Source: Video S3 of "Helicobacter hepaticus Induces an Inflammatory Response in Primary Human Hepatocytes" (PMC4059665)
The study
The authors culture hepatocytes isolated from human liver specimens together with the bacterium H. hepaticus, a species known to infect mouse liver, and examine how the liver cells and the bacteria fare in this co-culture.

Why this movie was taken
It is the 8-day time point of a series filmed at 6 h, 3 days and 8 days of co-culture. Strain ATCC 51449 was added at 100 bacteria per hepatocyte. Two-photon time-lapse, single panel, about 150 × 150 µm field, 2–4 Z-slices. White: DAPI, staining cell nuclei and bacteria. Green: AlexaFluor488-labelled antibody against human ICAM-1, an adhesion molecule on hepatocyte membranes. Red dots mark the starting positions of individual bacteria; red lines are their computed tracks. The paper does not explain the orange granular signal. The printed clock runs from 0:00:00 to 0:03:01, about 3 s per frame over 64 frames. Scale bar 20 µm.

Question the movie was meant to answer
After 8 days of co-culture, what is the motility of the bacteria near the hepatocytes, and what does ICAM-1 staining on the hepatocytes look like?

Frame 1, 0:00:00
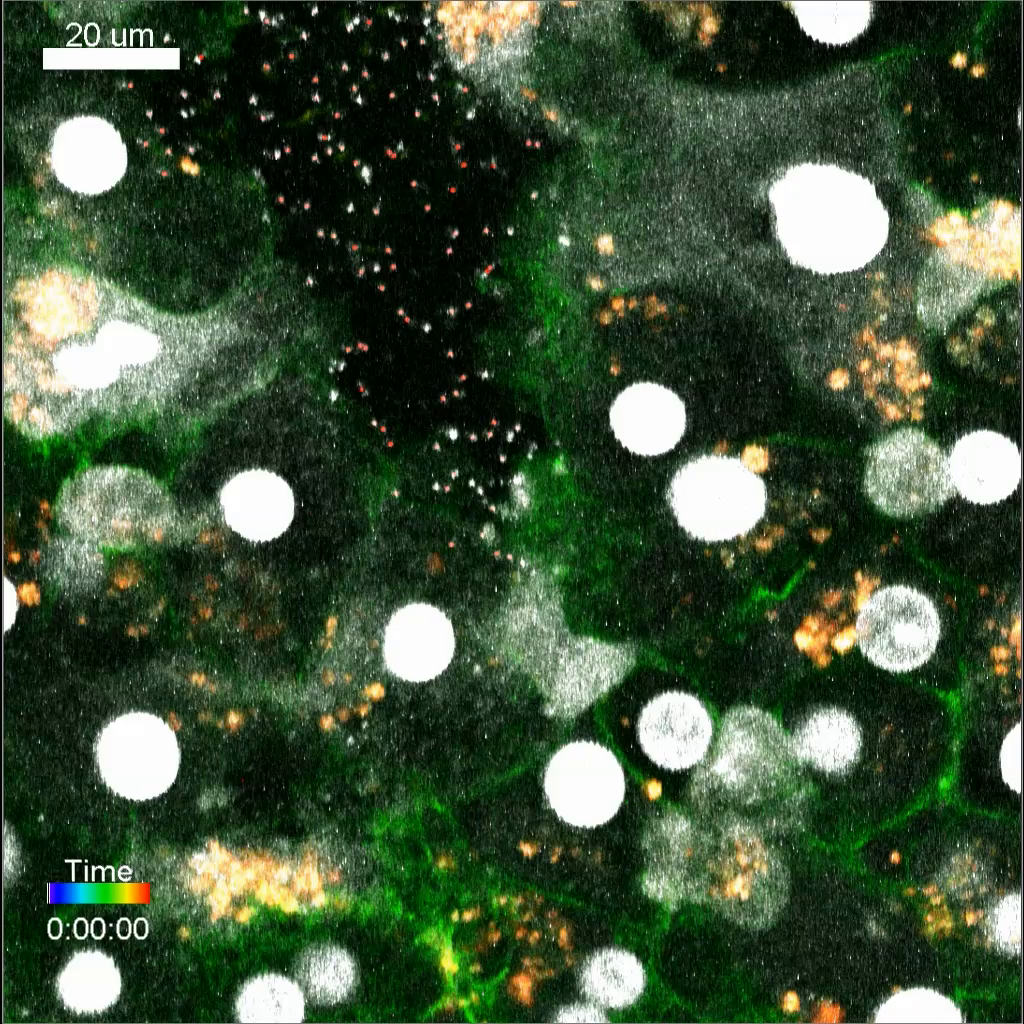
Primary human hepatocytes form a sheet of broad, tightly packed polygonal cells, sharing their space with *Helicobacter hepaticus*, a spiral bacterium known from other work to swim with a single sheathed flagellum at each pole. The experiment asks whether the bacteria still swim after 8 days beside human cells, and whether the hepatocytes display ICAM-1, the adhesion molecule that leukocytes bind through their integrins and that inflammatory signals usually raise.

Much of the sheet still stands: DAPI shows mostly round, smooth nuclei, some noticeably larger, as expected of polyploid hepatocytes. A few cells look less healthy, with DAPI haze through the cytoplasm; they may be dying. One hazy cell bordering the gap holds a two-lobed nuclear body, which could be a deformed nucleus or simply the two touching nuclei of a binucleate hepatocyte, a normal state in adult liver. ICAM-1 is uneven, tracing some cell borders as thin lines, forming brighter patches at some junctions and a diffuse haze elsewhere. Without an uninfected control, this cannot be called induction. The unexplained granules clustered inside cells, often near nuclei, are probably autofluorescent lipofuscin.

The bacteria, DAPI-stained specks, crowd a cell-free gap in the sheet and its margins. Many carry a start marker, but no tracks exist yet, so their motility remains open. Bacteria over or inside cells would be harder to distinguish against the cytoplasmic signal.

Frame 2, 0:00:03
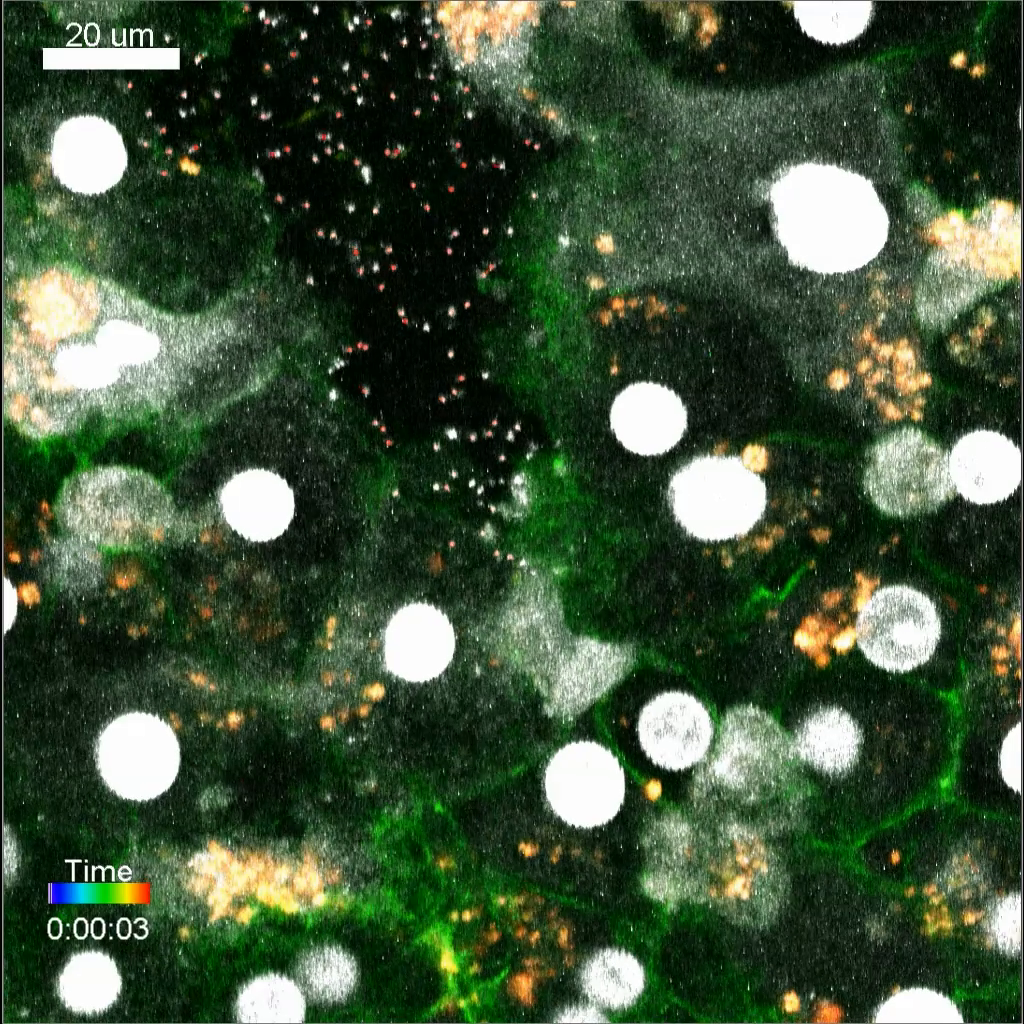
Most of the bacteria in the cell-free gap are not swimming over these 3 s: nearly nine in ten DAPI specks are found again within a micrometre of where they were, against about one in ten expected by chance, and the crowd keeps the same pattern. *Helicobacter* species swimming freely average roughly 17–39 µm per second in broth [PMC10058440] and would have crossed or left the gap in this time. Even an unattached, non-swimming bacterium in thin fluid should drift a micrometre or two by Brownian motion, so many of these cells are probably held to the substrate, debris or each other. Stillness alone does not show whether they are alive, dormant or dead, and one interval could catch a pause. A few fast swimmers could also be missed at this frame rate.

The hepatocytes show no real change. Their ICAM-1 borders and granule clusters stay in place, as expected over seconds, and the slight shifts in nuclear texture are within focus and noise variation.

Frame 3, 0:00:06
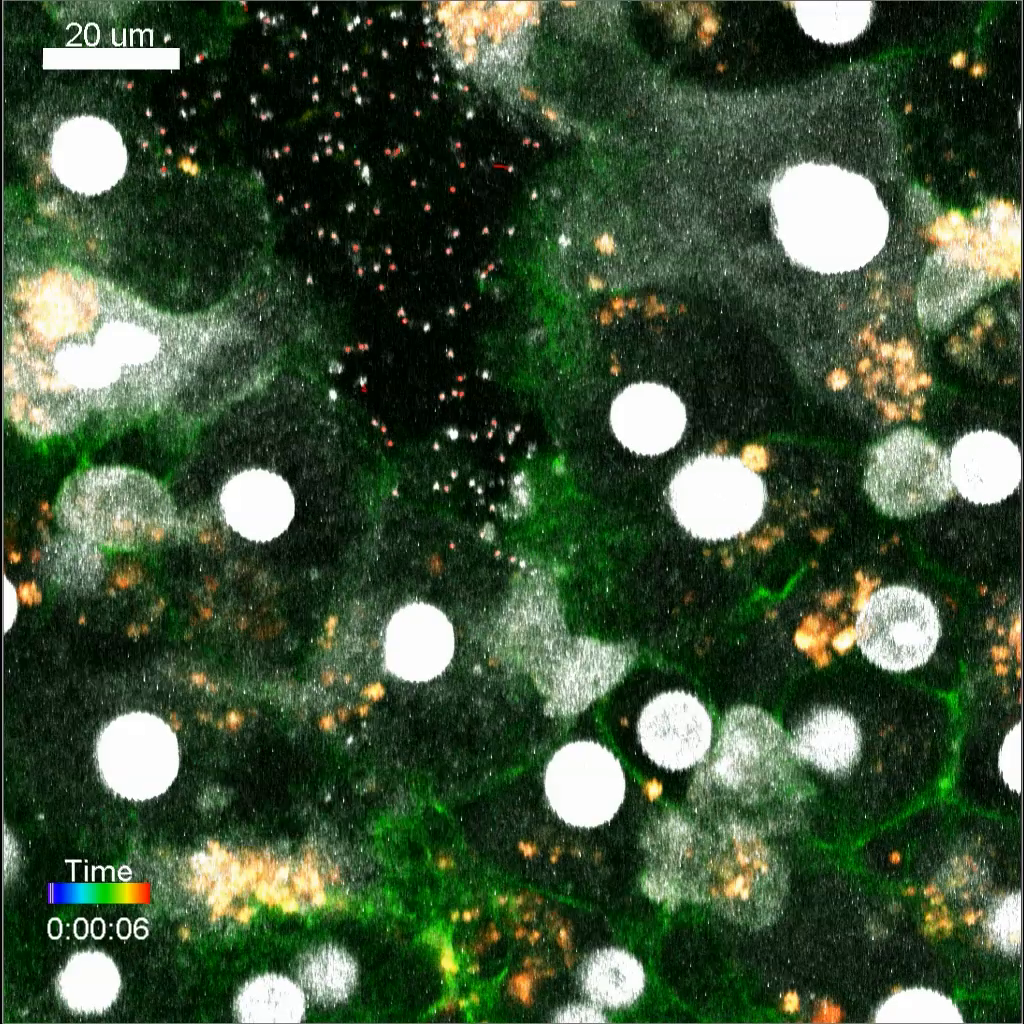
The bacterial population in the gap stays put for a second interval, so a passing pause becomes a weaker explanation: swimming cells pause independently, and a crowd this large would not all stop together twice. Nearly nine in ten DAPI specks are still within a micrometre of their first position, which supports the idea that most are held in place, probably by attachment to the substrate, debris or one another.

One bacterium near the hepatocyte margin stands out, with a short track of roughly 2 µm. That is well under 1 µm per second, far slower than free *Helicobacter* swimming, and about what Brownian motion could give a loose, non-swimming cell. It could also be a weak wriggle on a tether, or the software linking two neighbours; a single step cannot decide.

The hepatocytes keep the same ICAM-1 borders, nuclei and granule clusters, so over these seconds they serve as a steady reference, showing no large stage drift.

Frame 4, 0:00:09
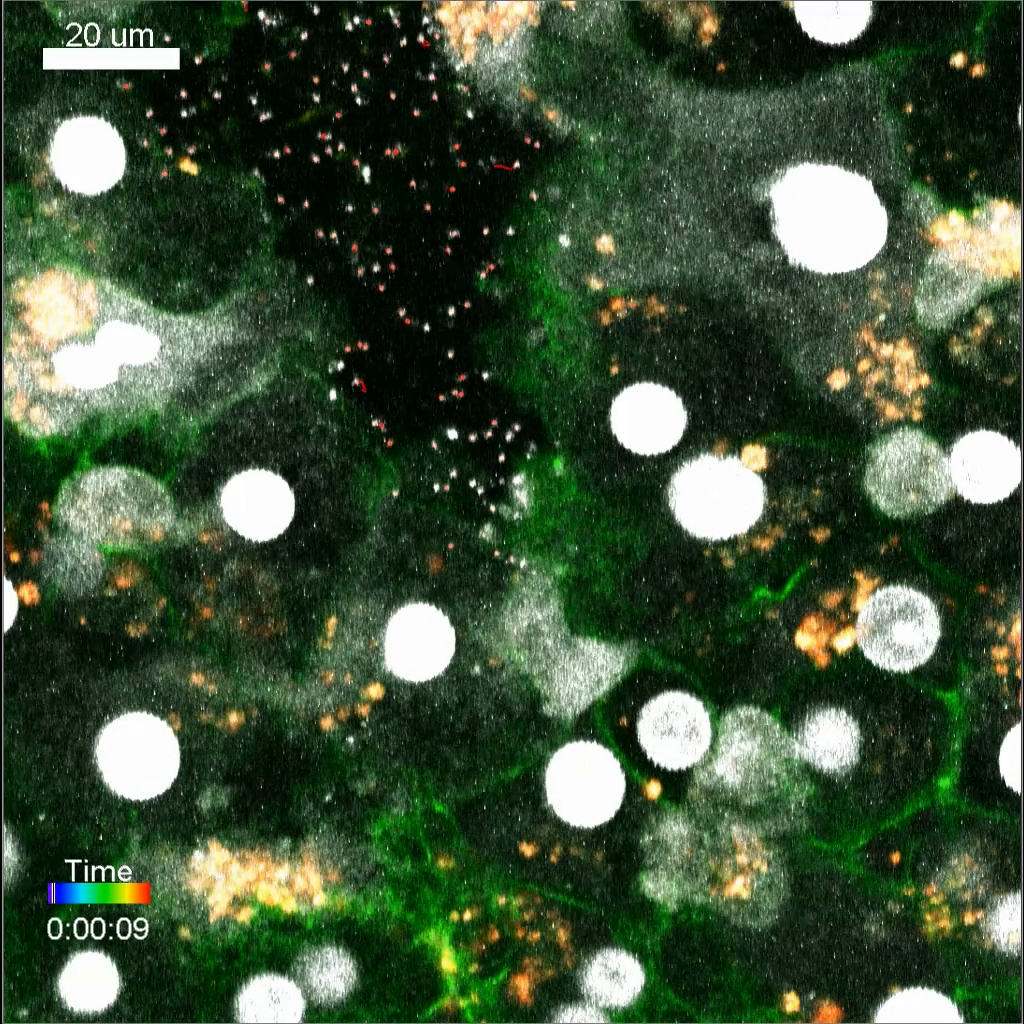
The *H. hepaticus* population is still overwhelmingly stationary after a third interval. Most bacteria in the gap remain within a micrometre of their first positions, as expected if they are held in place.

The exception near the hepatocyte margin has moved again. Its track grows by roughly another micrometre in about the same direction, to around 3 µm in all, and a DAPI speck sits at its leading end. That makes a wriggle around a fixed tether less likely, and the second step makes a one-off linking error somewhat less likely too. The bacterium is probably loose, but two steps in line can still arise by Brownian chance or a slight local flow, and it remains far slower than free swimming. A second bacterium, at the hepatocyte margin across the gap, has begun to move along a bent path just under 2 µm long, also with a DAPI speck at its tip; two cells moving in different directions speak against a common flow.

The hepatocytes show no real change in ICAM-1, nuclei or granules, so this is not the whole field drifting.

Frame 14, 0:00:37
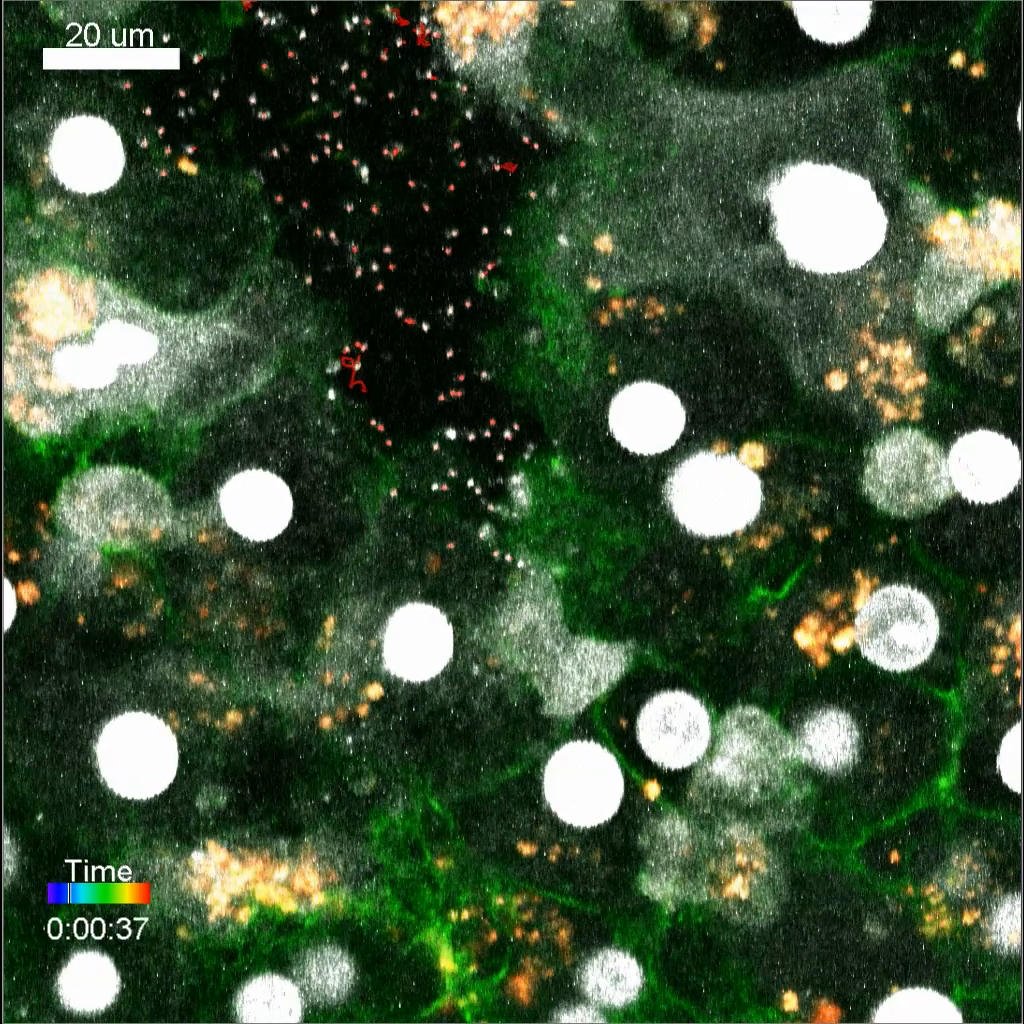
The stationary state of *H. hepaticus* has now lasted more than half a minute. Most bacteria in the gap, nearly nine in ten, are still found within about a micrometre of their first positions, which makes lasting attachment to the substrate, debris or each other more likely than a shared pause, although it still does not show whether they are alive.

A small minority do move, mainly near the gap's edges. The most mobile, beside the hepatocytes across the gap from the first mover, leaves a bent, looping track that spans about 5–6 µm, and a third wanderer has a patch of track about 3–4 µm across beside a granule-rich hepatocyte. Free diffusion alone could carry a non-swimming bacterium that far in this time, so these cells are probably loose and jostled rather than swimming, though weak motility remains possible.

The first mover has doubled back into a tangle about 3 µm wide. It therefore looks confined after all, perhaps by a tether or debris, and its return argues against steady flow.

The hepatocytes keep the same patchy ICAM-1 borders and intact nuclei, as expected over half a minute.

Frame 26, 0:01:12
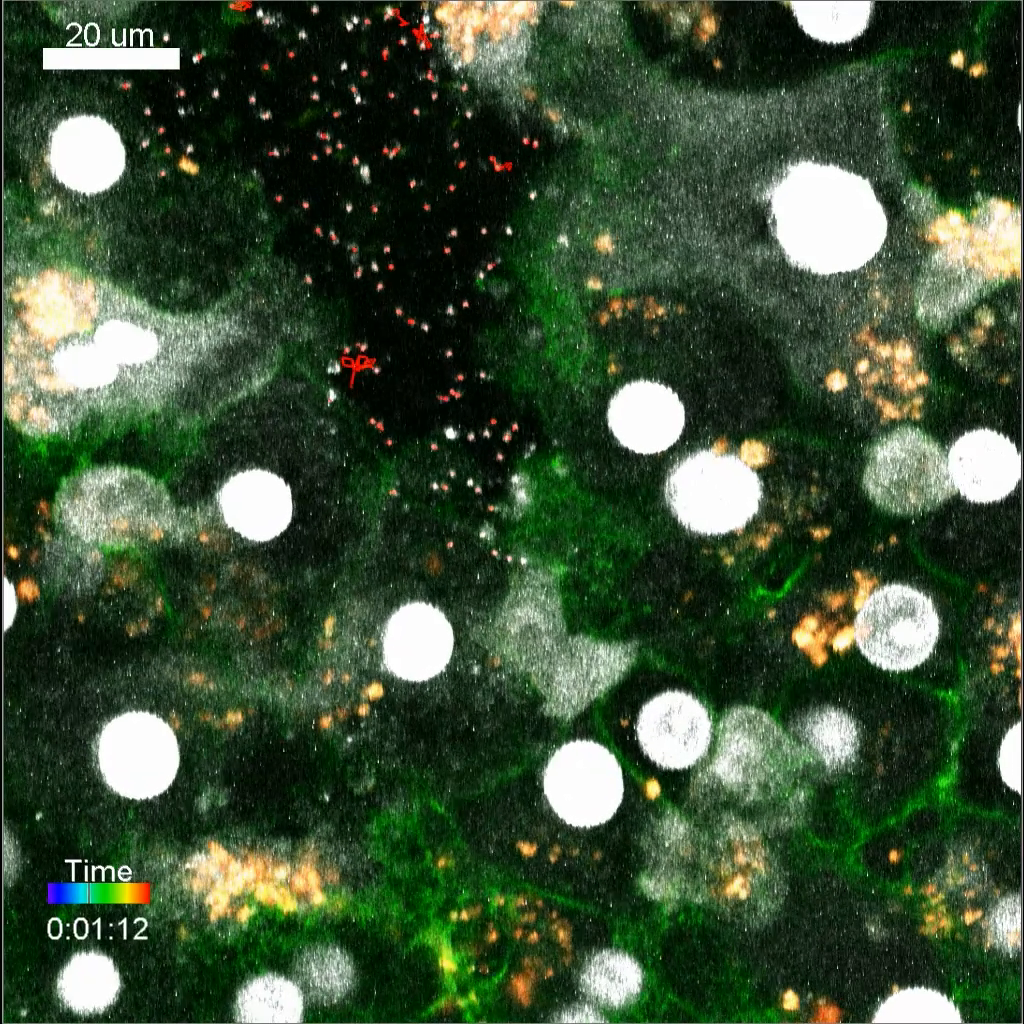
The *H. hepaticus* population remains essentially immobile after 72 s: about 85% of the DAPI specks in the gap still lie within about a micrometre of their first positions, which strengthens the case for lasting attachment over a pause.

The few movers are also staying local. Although twice the time has passed, the most mobile bacterium at the hepatocyte margin is only about 4 µm from where it began, and the first mover remains within about 4 µm. The oldest leg of the most mobile track is no longer drawn, so the visible patch, about 5–6 µm across, shows only recent travel. A free, non-swimming bacterium would usually wander further by now, so debris, the cell margin or a loose tether probably hinders them. Weak flagellar activity could still contribute to the jiggling, and a bacterium leaving the thin imaged depth would drop out of view.

The hepatocytes keep their granules and patchy ICAM-1 borders. One nucleus has dimmed in DAPI since half a minute while a brighter nucleus nearby has not, so it is probably slipping out of the thin focal depth rather than losing DNA.

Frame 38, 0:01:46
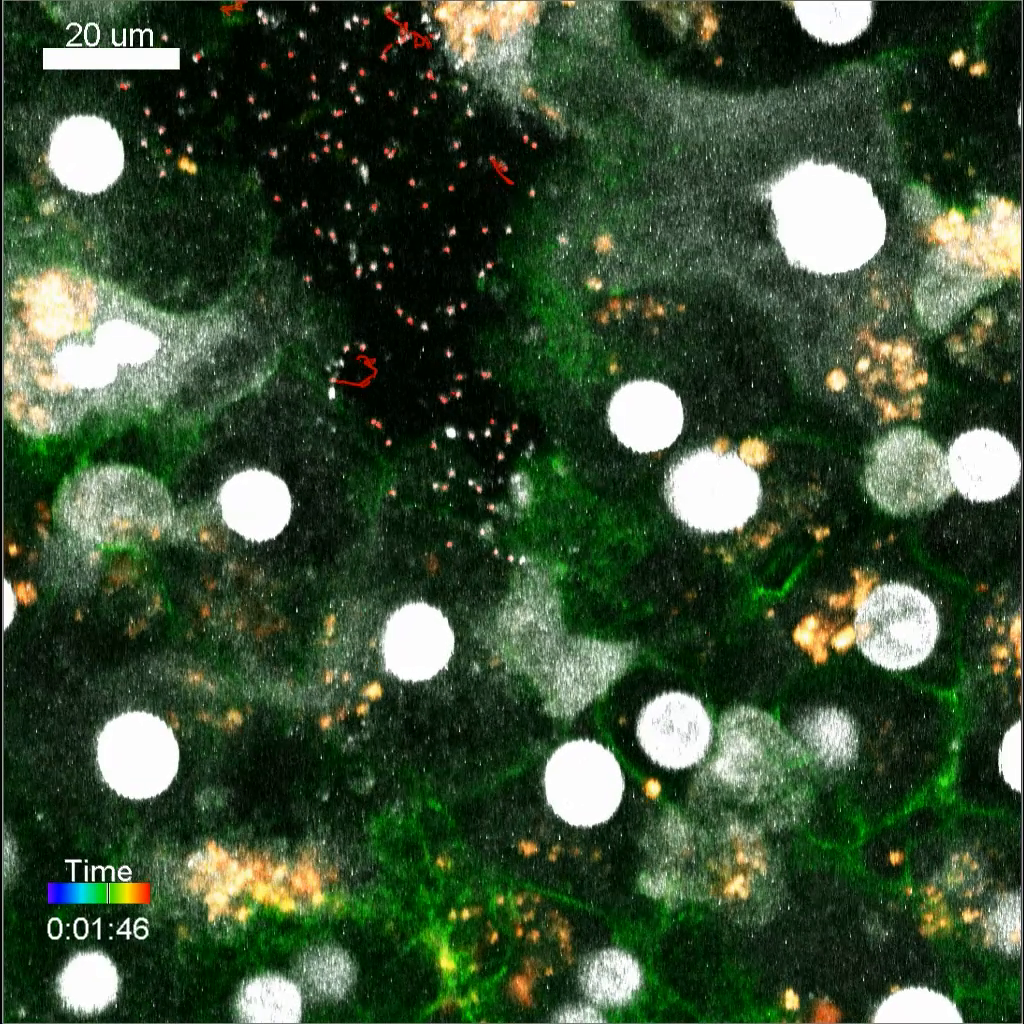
The *H. hepaticus* population is still not swimming after 106 s. Most DAPI specks in the gap keep the same arrangement relative to each other and to the hepatocyte nuclei, so lasting attachment remains the best explanation, though it does not show whether they are alive.

The few loose bacteria at the gap's margins have ranged further. The first mover's tangle has opened into a path about 5 µm long. The most mobile bacterium has left its looping patch, curved back through the gap and stopped against the hepatocyte margin, beside a bright bacterium that has not moved, leaving a hooked track about 6–7 µm across. A DAPI speck sits at the track's tip in frame after frame, so this journey is real movement rather than a tracking swap. Its steps average about a micrometre per 3 s, several-fold less spread than free diffusion would give a micrometre-sized particle in water, which fits slow diffusion through sticky surroundings; weak flagellar activity remains possible. Beside the granule-rich hepatocyte, several wanderers' tracks now meet, and linking errors are likelier there.

The hepatocytes keep their granules and patchy ICAM-1. The dimming nucleus has faded further, probably still through focus.

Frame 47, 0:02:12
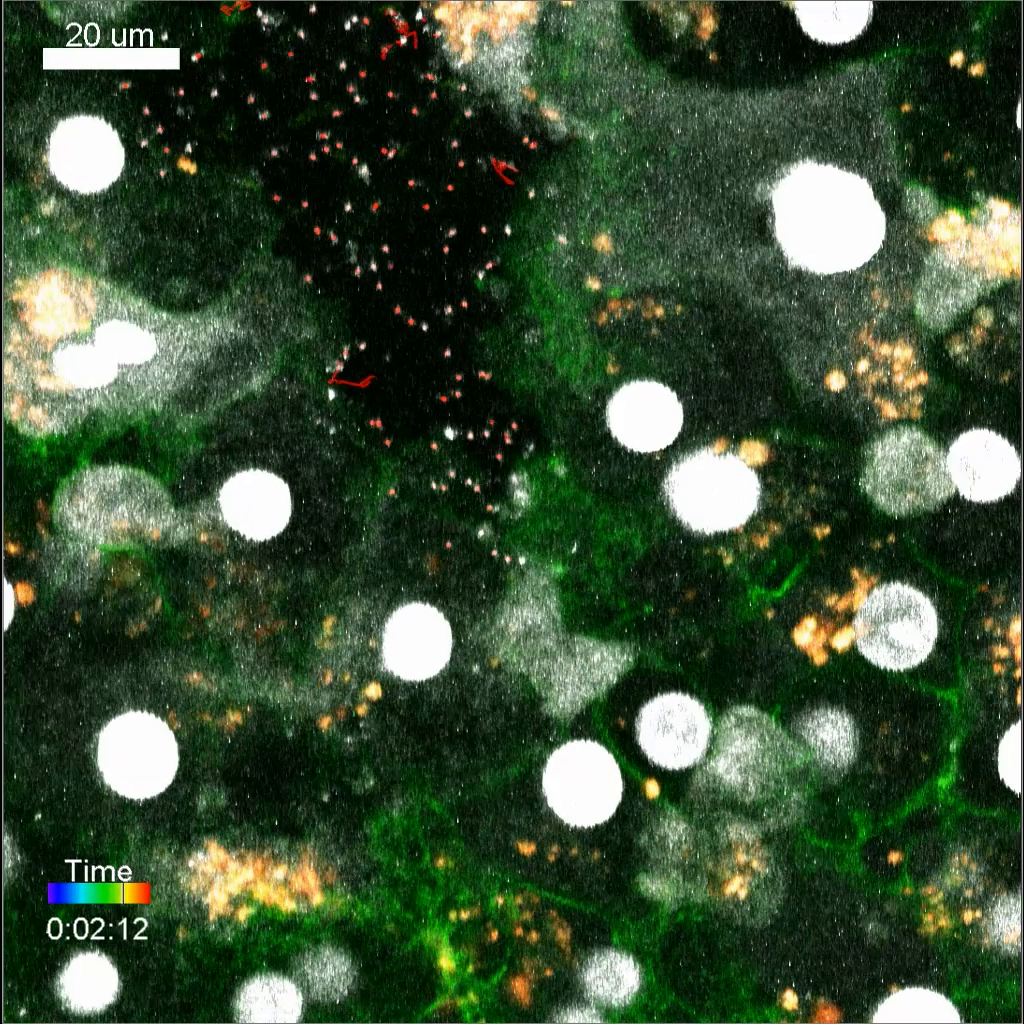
The *H. hepaticus* population is still held in place after 132 s. About four in five DAPI specks in the gap remain within about a micrometre of their first positions, and no track shows a run across the gap of the kind free swimming would produce.

The most mobile bacterium has paused and then moved on. It stayed at the hepatocyte margin beside its bright, motionless neighbour until about 0:01:58; by the next frame its DAPI speck had gone from that spot and its track bent along the margin, about 1.5–2 µm, into a small cluster of jiggling specks. The stop of nearly 20 s followed by release looks like brief sticking to the cell edge or to a neighbour. Inside the cluster the software may be following any of several bacteria, so the path from here on is less certain. The first mover's path has folded into a V a few micrometres across. Such stops and reversals fit hindered diffusion better than sustained swimming, but do not exclude weak flagellar activity.

The hepatocytes keep their granules and patchy ICAM-1 borders, and ICAM-1 shows no visible redistribution over this interval.

